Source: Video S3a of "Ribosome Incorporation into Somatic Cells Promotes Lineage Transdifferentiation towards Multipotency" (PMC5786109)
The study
The authors add purified ribosomes, from bacteria or other organisms, to freshly trypsinised somatic cells, mainly human dermal fibroblasts (HDFs), and test how the cells' behaviour and identity respond.

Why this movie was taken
The text cites Videos S3a,b for live behaviour of HDFs after ribosome treatment. Cells are trypsinised, mixed with ribosomes before they attach and plated in human ES/iPS medium; the time-lapse methods name Lactobacillus acidophilus ribosomes and an IncuCyte ZOOM with a 10x objective. Single panel, greyscale transmitted light, no fluorescent marker visible. The printed clock runs from day 0, 0:00 to day 2, 0:00 over 50 frames, so about 1 h per frame. Field 0.80 x 0.64 mm; scale bar 200 µm. Unsure: the caption gives only the video number, so treatment and cell type are inferred; one figure legend instead links S3a,b to mouse embryonic fibroblasts, and how S3a differs from S3b is not stated.

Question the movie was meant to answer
What do the cells do over the first two days after ribosomes are added, in position, shape, contact with each other and division?

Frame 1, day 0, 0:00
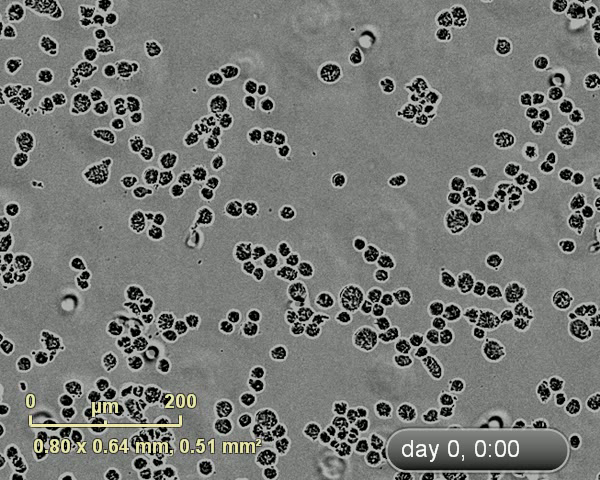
These are probably dermal fibroblasts, though mouse embryonic fibroblasts are possible, freshly stripped from their substrate and mixed with purified bacterial ribosomes. In a dish, a fibroblast normally grips matrix proteins such as fibronectin through integrins, anchors actin stress fibres there, and pulls itself into a flat, migrating spindle. Trypsin digests these attachments and many surface proteins, so cortical actomyosin tension rounds the cell up. Untreated fibroblasts usually replace the lost adhesions and spread within hours. The experiment asks whether cells exposed to ribosomes do the same, or instead stay round, favour one another over the substrate, stop dividing or die.

At this first time point the cells have settled but hardly spread: nearly all are compact and bright-rimmed, roughly 15 to 35 µm across, with granular interiors and no broad lamellae. A few are oval or tapered, and some carry small knobs that could be blebs or first protrusions. Many already touch in short chains and loose groups, with individual outlines still distinct. That could reflect incomplete dissociation, chance settling or early stickiness; one frame cannot separate these, nor show firm attachment. The wide size range probably mixes single cells with larger or fused ones and tight clumps. A few out-of-focus bodies may be floating cells or debris.

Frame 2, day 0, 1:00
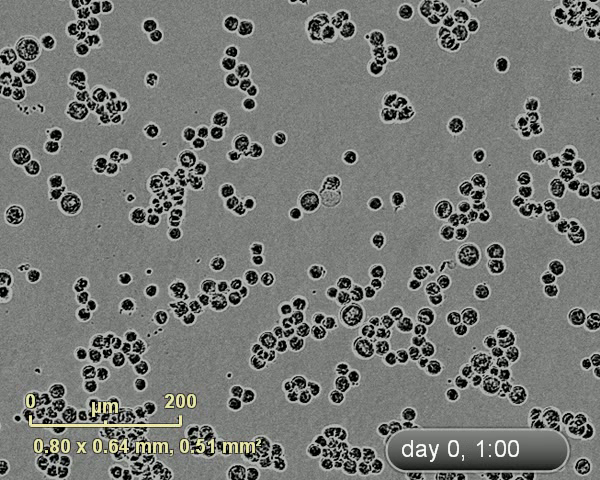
The cells have not begun to spread after an hour; they have become rounder and gathered into more compact groups. Most of the tapered, knobby outlines of the first time point are gone, replaced by smooth spheres without lamellae. Cortical actomyosin tension is therefore probably still unopposed by substrate adhesion, and the early knobs look more like blebs or remnants of detachment than the start of spreading. Sharper focus may add to the smoothness.

The arrangement has changed so much that few cells can be matched, although debris fixed to the dish has kept its place, so the cells themselves have moved. Without visible crawling protrusions, they were probably carried by medium while loosely attached. Chance collisions followed by sticking would build these chains, rings and clumps, through cadherins or perhaps surface-bound ribosomes; neither is visible here. In mouse fibroblasts, trypsin strips much of the N-cadherin, which then recovers with time (PMC7787963), so cadherin grip may still be weak. In the paper's companion recording S3b, whose treatment is not stated here, many cells are already flattening by this time. One pale, low-contrast body may be a lysed cell; no division is evident.

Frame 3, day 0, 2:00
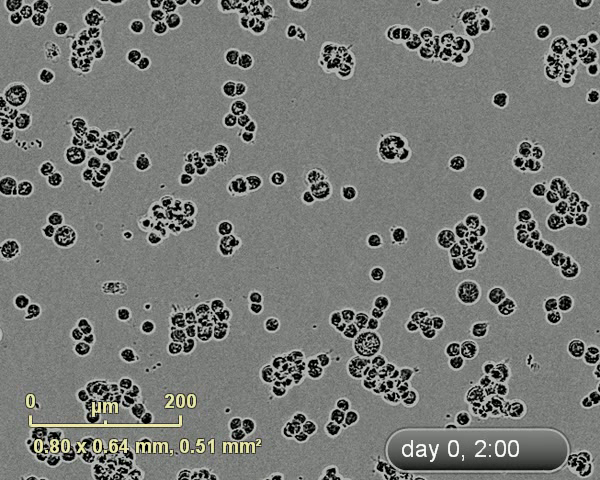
The touching cells are now pulling together into tighter aggregates, while spreading has still not begun. Once a common shift of the whole field is discounted, many single cells and small groups keep their relative places, so drift and collision explain less of this interval than of the last. Contraction within existing groups explains more: an open ring of cells has closed into a dense clump, several straggling chains have shortened, and one four-cell group has rounded into an almost single mass with blurred internal borders.

This resembles compaction, in which growing cell-cell adhesion and cortical actomyosin tension shrink the exposed surface. Cadherins or ribosome-mediated stickiness could supply the adhesion, but neither is visible.

A few clumps and single cells carry fine spikes, possibly filopodia or retraction fibres, but no broad lamellae. Two pale, granular bodies may be dying cells or remnants. No division is evident.

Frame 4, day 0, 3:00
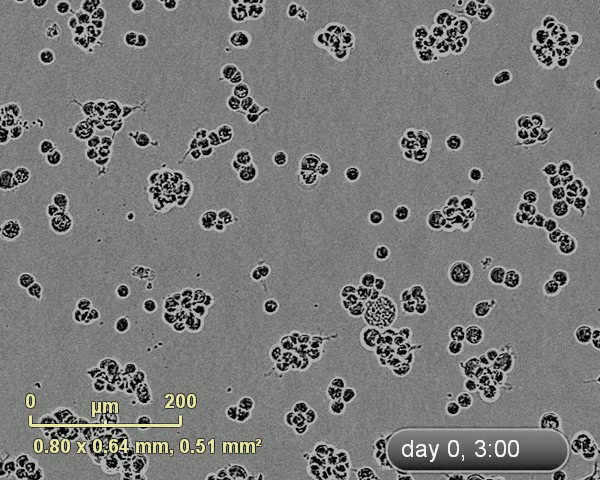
The aggregates keep compacting, and some cells have now begun to reach outward. Allowing for a whole-field shift, a straggling row has been drawn into a compact clump, an elongated group has shortened by about a third, and a long chain has contracted. Cohesion and actomyosin tension therefore probably still outweigh grip on the dish.

Thin, sometimes branched processes now project from several aggregates and a few lone cells. Their number and length suggest actin-based protrusions probing the substrate, although retraction fibres remain possible; broad lamellae are still absent and most isolated cells stay round.

One large granular cell between two groups has widened from about 35 to 42 µm, losing its bright rim and becoming evenly grainy, probably swelling as its membrane fails. The earlier nearly single mass, if correctly matched, has moved roughly 35–40 µm and shows separate cells again, so its blurred borders were not fusion. One lone cell has become oblong, but no cleavage furrow indicates division.

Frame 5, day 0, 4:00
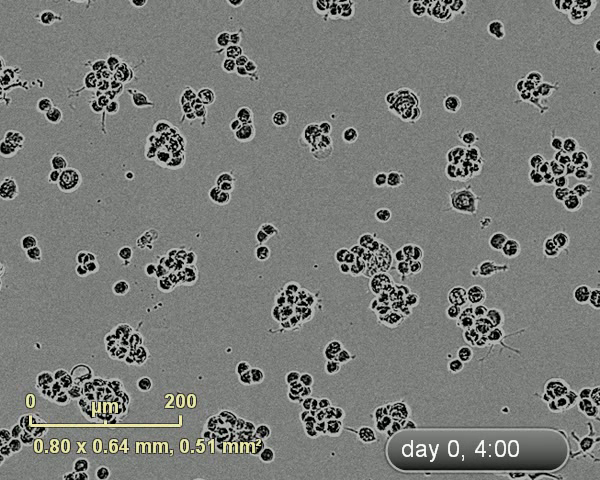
The cells are now gripping the dish while the aggregates keep contracting. One large cell, probably the isolated round one from an hour ago displaced about 45 µm, has flattened into a polygon with a visible central nucleus-like region and a spiky margin. Another, at the edge of the field, has branched into at least four processes around a small body. Integrin adhesions and actin polymerisation are presumably beginning to overcome cortical tension. Two other lone cells have become tapered or two-ended, and one aggregate has sent out branched processes roughly 40–50 µm long; growth this long favours active protrusion over retraction fibres.

Most cells remain round, however. Near the edge of the field, neighbouring clusters and their dangling chain have merged into one mass, and two separate cells have closed to contact, from about 33 to 19 µm between centres.

The large granular cell has neither burst nor clearly enlarged and now sits tucked against a group, so my earlier reading of membrane failure is uncertain; early radial spreading is also possible. The oblong cell now looks notched, but not convincingly divided.

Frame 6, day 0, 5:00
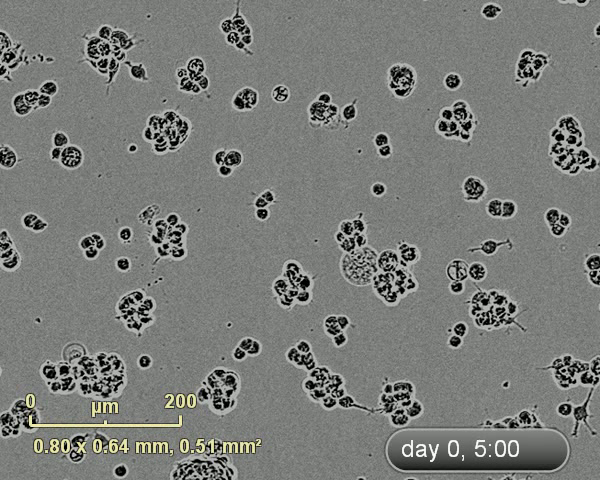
The aggregates keep compacting and are drawing in neighbours, while grip on the dish proves reversible in some cells. The flattened polygonal cell, probably the one now displaced about 20 µm, has rounded up again, so its adhesion was not stable. The branched cell at the edge of the field has not let go: it still holds three processes, the longest about 40 µm.

A two-ended lone cell has extended opposed processes to span nearly 60 µm. Another, which had a thin process pointing at an aggregate, probably moved its body nearly 30 µm along it and joined, trailing a process about 40 µm long toward the next clump. This suggests traction-driven movement can assemble aggregates, beyond drift. The right-hand loose network has contracted into a compact mass, though one trio has separated from a tightening aggregate.

The large granular cell has reached about 50 µm, paler and smoothly circular without lamellae; this favours swelling and probable injury over spreading. One round cell now shows a dark bar across a clear interior, possibly a metaphase plate, but vacuoles or optical contrast could mimic it; no completed division is evident.

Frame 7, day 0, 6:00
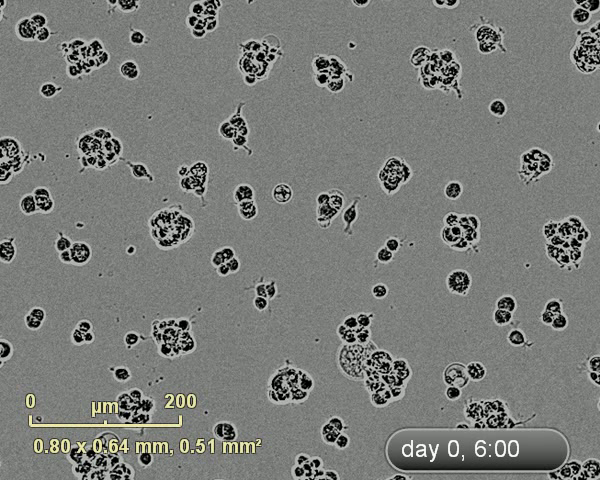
The aggregates are rounding up into smoother, more spheroid-like masses, so cell-cell cohesion and cortical tension still outweigh grip on the dish. After discounting a whole-field shift of about 130 µm, a spiky upper-left aggregate has lost most of its processes and tightened, the elongated right-hand mass has shortened, and a lobed central clump now has a nearly continuous outline with less distinct internal borders.

Lone cells keep testing the substrate without settling. The long two-ended cell has probably moved about 35 µm and pulled back to a rounded body with one short tail, while another beside a small group has become a two-ended spindle about 50 µm long. Adhesions are apparently forming and releasing within an hour.

The dark bar I called a possible metaphase plate was probably cytoplasm between vacuoles: that cell now shows clear, rounded compartments and no daughters. A second cell, crossed by dark strands, looks similar. The swollen granular cell has stopped enlarging, and the adjoining cluster now overlaps its edge.

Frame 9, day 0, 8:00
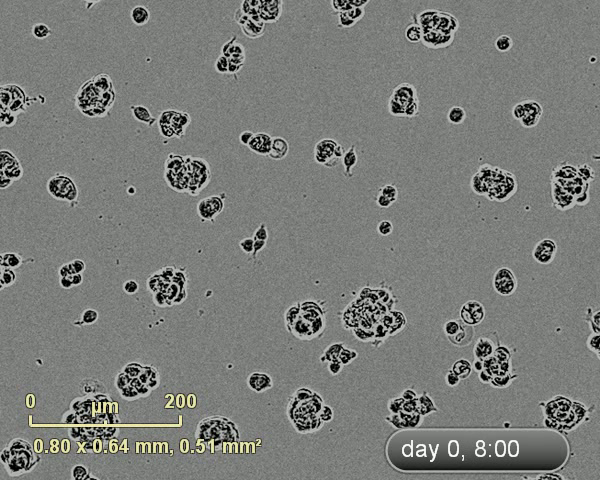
The aggregates are merging and compacting faster than the cells can settle on the dish. The two clusters flanking the swollen granular cell first frayed, putting out short processes and thin margins, then pulled in within an hour to form one mass; their combined span fell from about 125 to 85 µm. This order suggests brief substrate traction followed by actomyosin contraction and stronger cohesion.

Small groups show the same process: several trios and a foursome have become smooth ovals with hardly any visible internal borders. Compaction is likelier than fusion, since an earlier blurred group separated again. An isolated grainy cell has probably joined a neighbouring aggregate.

The swollen cell is no longer distinct; it may have collapsed, or been covered or enclosed by the merged mass. Elsewhere, a large vacuolated cell has paled to a thin outline, consistent with lysis, and its neighbour now shows clear compartments. These suggest stress in some cells. A few lone cells keep short tails, but stable spreading and division remain absent.

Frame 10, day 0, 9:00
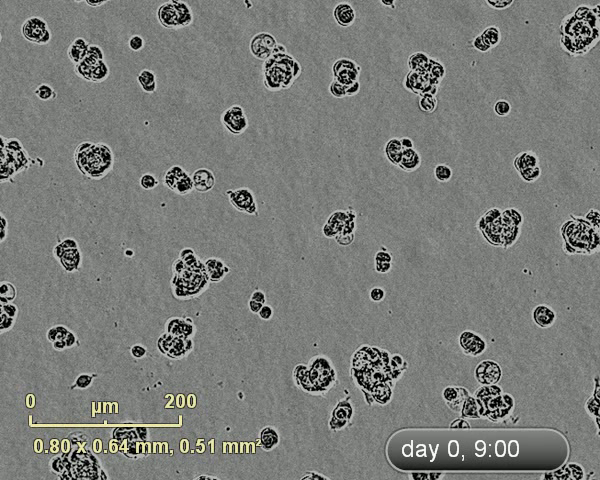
The aggregates are still gathering neighbours and contracting, and their temporary grip on the dish is failing again. After discounting a whole-field shift of about 80 µm, a two-lobed aggregate has probably moved some 50 µm to meet a smaller neighbour, and another now abuts the spindle cell that lay beside it. A ragged four-lobed group has drawn into one narrow, tapered body, while the large lower aggregate and its neighbour have lost most of their fringe of spikes. Actomyosin contraction and cell-cell adhesion could explain this, though loosely held clumps may also drift together.

Next to the paled cell, a cluster has closed roughly 30 µm, and an angular cell now bridges them, suggesting tension through cell contacts. The paled outline has become smaller and grainier, supporting a collapsing remnant over a living vacuole. Its vacuolated neighbour has swollen slightly, from about 32 to 35 µm, and reached the cluster. Lone cells are mostly round; no division is evident.

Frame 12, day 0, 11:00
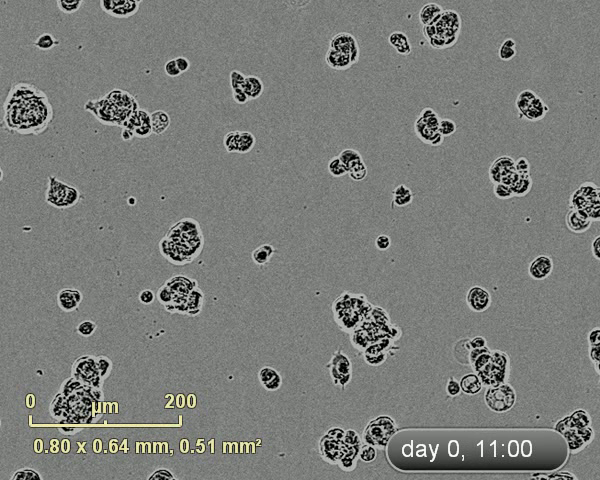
The aggregates are now growing mainly by joining one another, and their contacts are tightening into continuous masses. The large lower aggregate and the two-lobed one beside it touched within an hour and now form a single body, their centres drawn from about 80 to 40 µm. Another aggregate has absorbed its small neighbour into a smooth oval. On the left, a group carrying a vacuolated cell probably closed a gap of over 100 µm between centres and docked on a round aggregate, too far for contraction alone; loose attachment and drift, perhaps aided by traction, fit better.

Lower right, the swollen vacuolated cell has swung from above its cluster to below, suggesting the cluster pivoted while poorly anchored. Two lone cells approached to about 30 µm and separated again, so encounters do not always bind.

A tapered lone cell rounded up and is now probably a doublet. Division is possible, but no mitotic figure was seen, and a clump turning on its side could look the same.

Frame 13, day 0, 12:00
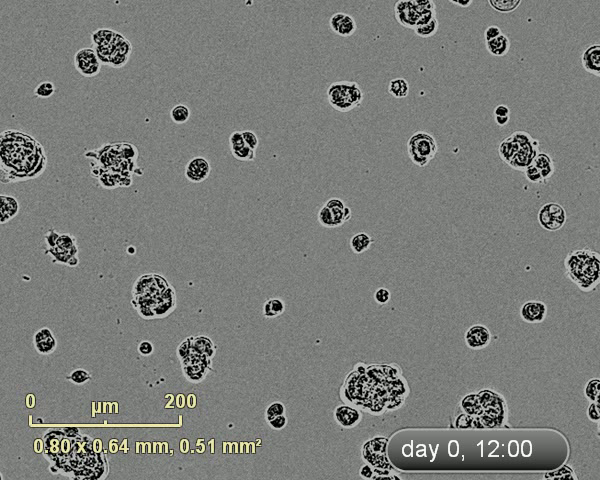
Cohesion continues to beat substrate grip: the aggregates keep compacting. After discounting a whole-field shift of about 65 µm, the long lower aggregate formed by merging has drawn in from about 125 to 90 µm, becoming one broad mass. The spindle cell beneath it has lost its spikes and rounded up. Two groups farther up have probably come into contact, their centres closing from about 70 to 40 µm, while a central trio has tightened into a near-sphere.

Tightening is not uniform. The group on the left that had docked with a vacuolated cell is now one ragged body with stubby processes, and the pale cell is no longer recognisable; it may have lysed, detached or been covered. A neighbouring cone-shaped group has also sprouted short spikes, so actin-driven probing, or blebbing from stressed cells, continues at some surfaces.

One round lone cell now appears as two touching cells. Division is possible, but rotation of an existing pair fits too, since another doublet now appears single.

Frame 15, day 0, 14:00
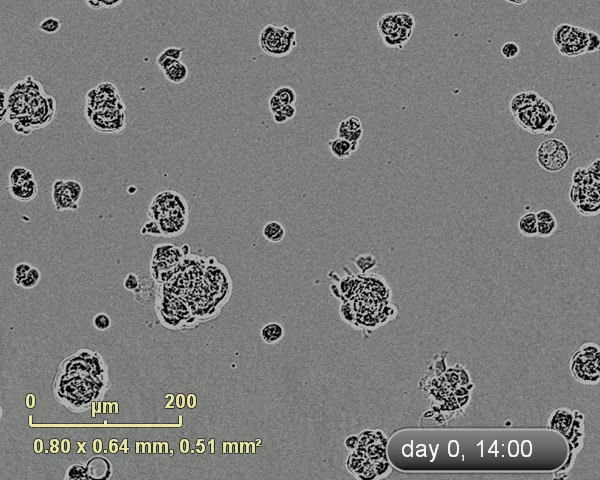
The aggregates are still fusing their boundaries by contraction, but a few surfaces are renewing contact with the dish. After discounting an upward field shift, the paired group at upper right has become one smooth oval, and the ragged body on the left has withdrawn its processes and rounded. That reversibility favours actin-driven probing over blebbing from dying cells there. A large mass entering from the lower edge probably drifted roughly 150 µm and docked on an oval aggregate, too far and fast for contraction alone.

The lower central aggregate first tightened, apparently absorbing its neighbour, then sprouted finger-like processes and a pale, flattened outlier. The one to its right frayed progressively; spreading or damage would fit. The cone-shaped group has become angular while holding its place relative to fixed debris, suggesting real anchorage.

One stationary vacuolated cell swelled from about 37 to 43 µm and paled, and a faint ghost beside the docked mass suggests lysis. A new two-cell pair probably reflects joining; division was not seen.

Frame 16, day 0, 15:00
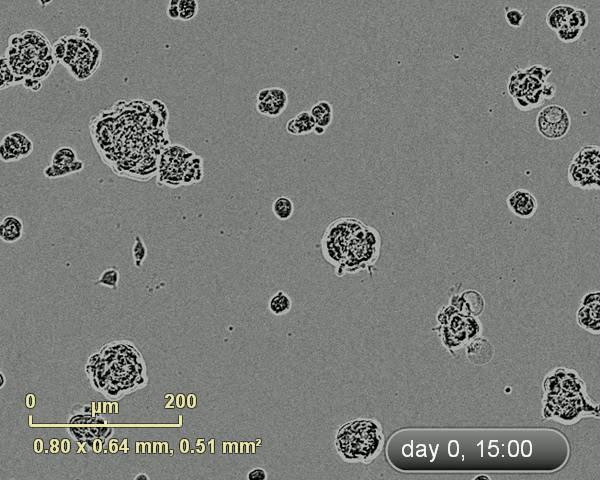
The aggregates remain mobile and contractile, while a few small cells are gaining a firmer hold on the dish. Relative to fixed debris, the largest mass has probably travelled about 170 µm and now abuts an oval neighbour, so drift while weakly anchored is likelier than crawling. Another aggregate now touches the mass at the upper left, although a clear boundary remains between them. The central aggregate has rounded up, losing its pale outlier and most of its processes, so that spreading was not sustained.

By contrast, two lone cells left behind by the largest mass have stayed nearly in place and become tapered, one a spindle about 45 µm long. The cone-shaped group has also held position and widened its flat base from about 40 to 53 µm, strengthening the case for adhesion.

The frayed aggregate now carries two pale, swollen bodies beside short, fine spikes, so cell injury and active protrusion may both be at work. The upper-right oval has become ragged again, so its smoothing was reversible. The vacuolated cell has stopped swelling appreciably. No division is evident.

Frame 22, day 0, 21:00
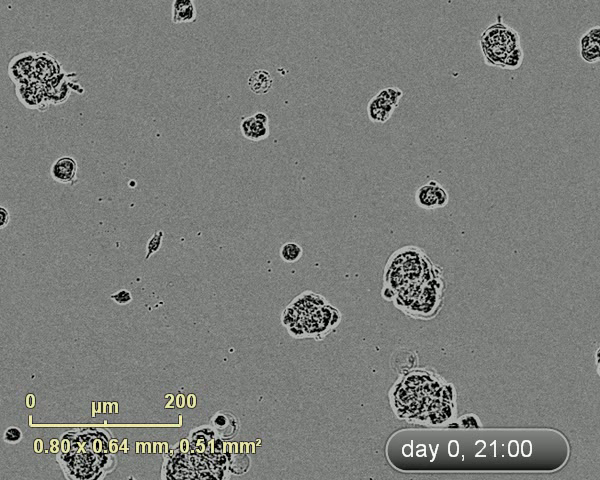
The aggregates keep building larger, smoother bodies by docking and contracting, but one first shows how strongly it can engage the dish. At 16:00–17:00 the frayed aggregate put out thick, tapered processes, became star-shaped as it met its neighbour, then withdrew them within about an hour and was drawn into a compact mass. Active actin-driven protrusion therefore occurred, with pale, probably injured cells attached. Tension across the new contacts may have overpowered substrate adhesion.

The central aggregate likewise gained a partner around 19:00; two lobes have become one oval with a faint seam. The largest mass took up neighbours on both sides, then drifted out of view.

The cone-shaped group has lost its flat base and rounded up, yet it has stayed within about 20 µm of its place relative to debris, so losing its spread shape did not mean losing its hold. The upper-left aggregate has also kept its position. The two tapered lone cells remain attached yet mobile: their net movement was roughly 40 and 17 µm, with alternate rounding and elongation, consistent with slow crawling. A newly visible pale, speckled body with scattered fragments suggests cell death. No division is evident.

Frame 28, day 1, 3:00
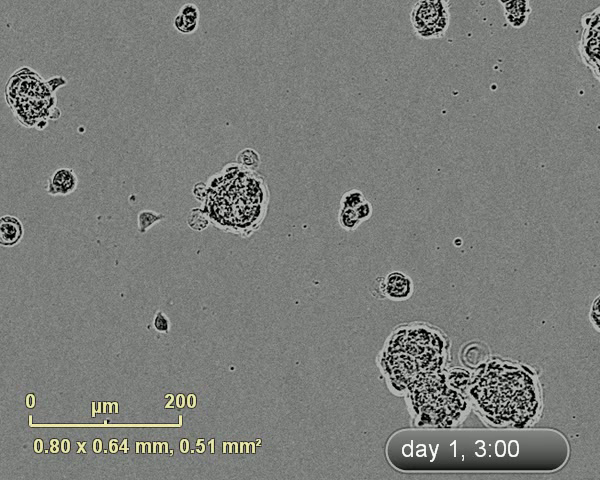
The aggregates are now joining into assemblies far larger than their parts, while the living clusters separate from dying cells. Two lower aggregates drew together from about 145 to 65 µm between centres in two hours, flattened against each other and became one mass. It docked on another ragged body, and by the end a further large aggregate abuts the chain. Each joint first keeps a seam, so cohesion precedes remodelling.

The mass carrying pale bodies probably drifted roughly 150 µm per hour, then slowed beside a lone attached cell. Its pale bodies later became smaller and grainier, suggesting collapsing cells or giant blebs.

The speckled, probably dead cell stuck to a small cluster and briefly bridged a chain, which broke there as it shrank to fragments; the two small clusters on the other side compacted together.

Both lone cells crawl on, and one has flattened into a paler triangle, the clearest spreading since the polygonal cell. Division is not evident.

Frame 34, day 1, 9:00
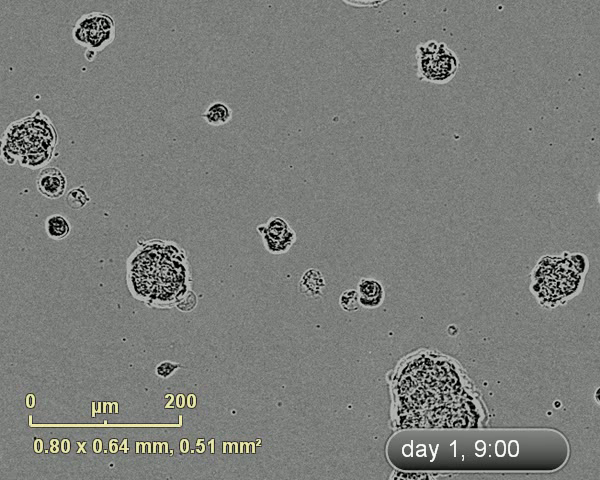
The large aggregates are remodelling contacts into single bodies, and an attached cell may be acting as a brake on one that was drifting. The lower assembly kept a notch between its lobes for about three hours, then rounded into an oval by 7:00. Its span fell only modestly, from roughly 215 to 190 µm, so cell rearrangement and interfacial tension probably smoothed it more than bulk shrinkage. Its lower end is now hidden, and at 8:00–9:00 a separate, smaller body has come up close to that end.

The mass carrying pale bodies moved about 95 µm relative to the small lone cell within the first hour, onto the place where the flattened triangular cell lay. It then stayed within about 20 µm for five hours, and the triangular cell is no longer visible. That cell was probably covered or incorporated and may tether the mass; new adhesions by the mass would also fit.

Smaller clusters still form short points and retract them, without sustained spreading. Several pale, speckled bodies suggest continuing death of individual cells. The remaining lone cell rounded, then regrew a thin tail. No division is evident.

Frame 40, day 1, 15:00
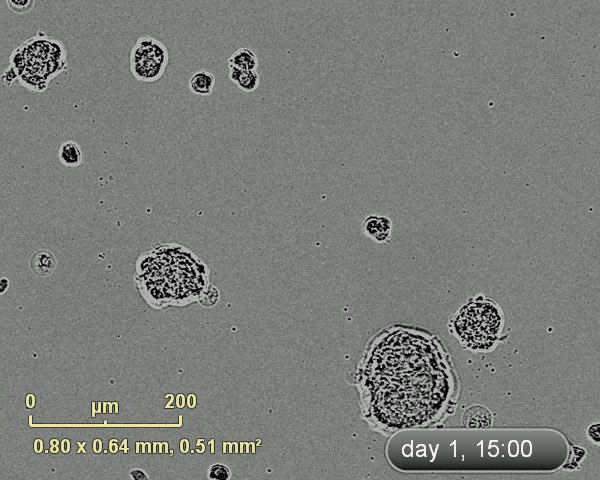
The aggregates are still taking in their neighbours, and one has now reached a second attached cell. At 10:00 the left-hand mass left its post over the triangular cell, moved about 75 µm in an hour and touched the remaining lone crawling cell. That cell is not seen again, and by 12:00 the mass sat over its place, where it has stayed within about 30 µm. The captured cell probably tethers it, although the pale body on its rim changed sides repeatedly; the mass therefore pivots, as if held at one small point.

The lower oval aggregate carried a distinct lobe beyond a deep notch at 11:00, probably the smaller body that had lain beside its hidden end. By 15:00 the lobe and notch are gone and the long axis has fallen from about 175 to 145 µm, as expected if cell rearrangement and contractile surface tension drive the rounding.

Delivery and binding remain separate steps. An aggregate on its right moved roughly 90 µm closer between 11:00 and 12:00, too fast for crawling, yet still sits about 25 µm away. A lone cell and small group closed from about 180 to 55 µm without joining. A small cluster lost its attached pale cell after ragged fragments appeared, consistent with death. Stable spreading and division are not evident.

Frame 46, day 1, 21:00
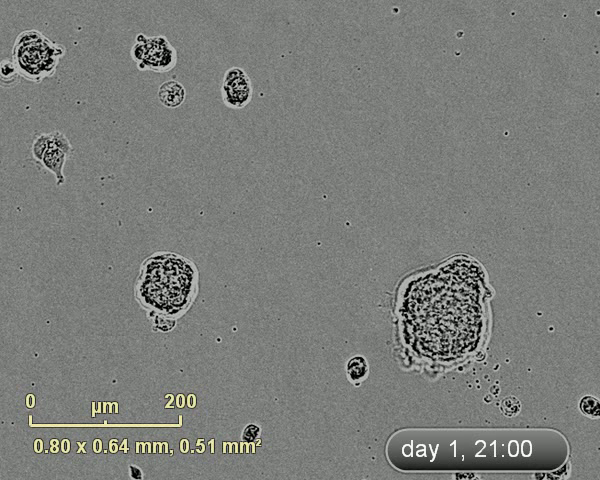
The large aggregate has now incorporated the neighbour it had only approached. They touched by 18:00, with centres about 95 µm apart; the smaller mass then flattened into a cap, with a visible seam, and by 21:00 the boundary is nearly gone, leaving one body with a shoulder. Once membranes meet, growing cell-cell adhesion and cortical tension could drive this liquid-like merging without any cell fusion. A lone cell and a doublet have likewise become one smooth oval.

Some cells still choose the substrate. The small body on the left, probably the former cone-shaped group that has kept to this spot since the first day, sprouted spikes by 17:00 and then flattened, and is now about 70 µm long with a tail; this is the most sustained spreading so far. An internal border fits more than one cell. A small cluster also grew processes and held position, then rounded up by 19:00 and moved about 75 µm in the next hour, consistent with lost anchorage permitting drift.

The left-hand aggregate kept pivoting, as its attached pale body shows, while holding its place, which supports a tether beneath it. No division is evident.

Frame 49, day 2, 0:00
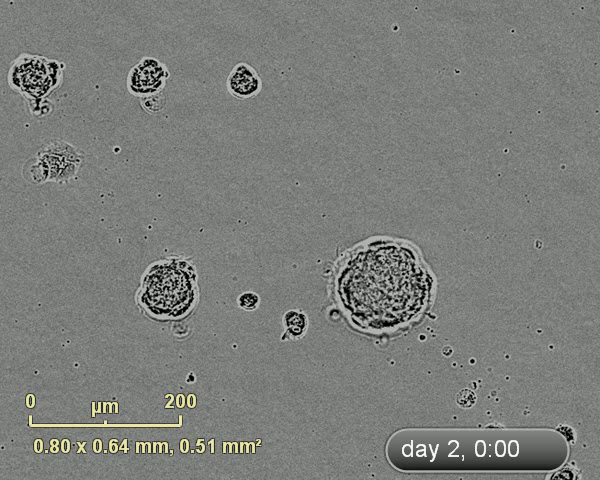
The largest aggregate has finished absorbing its neighbour: it passed through a diamond and then a lobed outline before becoming nearly round, about 140 by 133 µm. Cell rearrangement under cortical tension and cell-cell adhesion probably erased the shoulder. The upper oval also became rounder, though tilting could contribute.

Relative to stationary debris, the large mass shifted about 100 µm. A nearby small group, if correctly matched, went the same way, falling some 40 µm farther behind before closing up again, so fluid motion probably carried both as separate, unanchored bodies. The left-hand aggregate hardly moved meanwhile, as expected if it is tethered. The spread cell or pair also stayed within about 10 µm. It narrowed, then lost its tail and flattened into a broad, spiky-edged shape beside a pale, round body, perhaps a bleb or injured cell.

A pale, probably dying cell docked on an upper cluster and changed sides, suggesting the cluster pivots. Over two days, cohesion has mostly outcompeted spreading, with no convincing division. This movie alone cannot assign that to ribosomes, nor show changed cell identity.

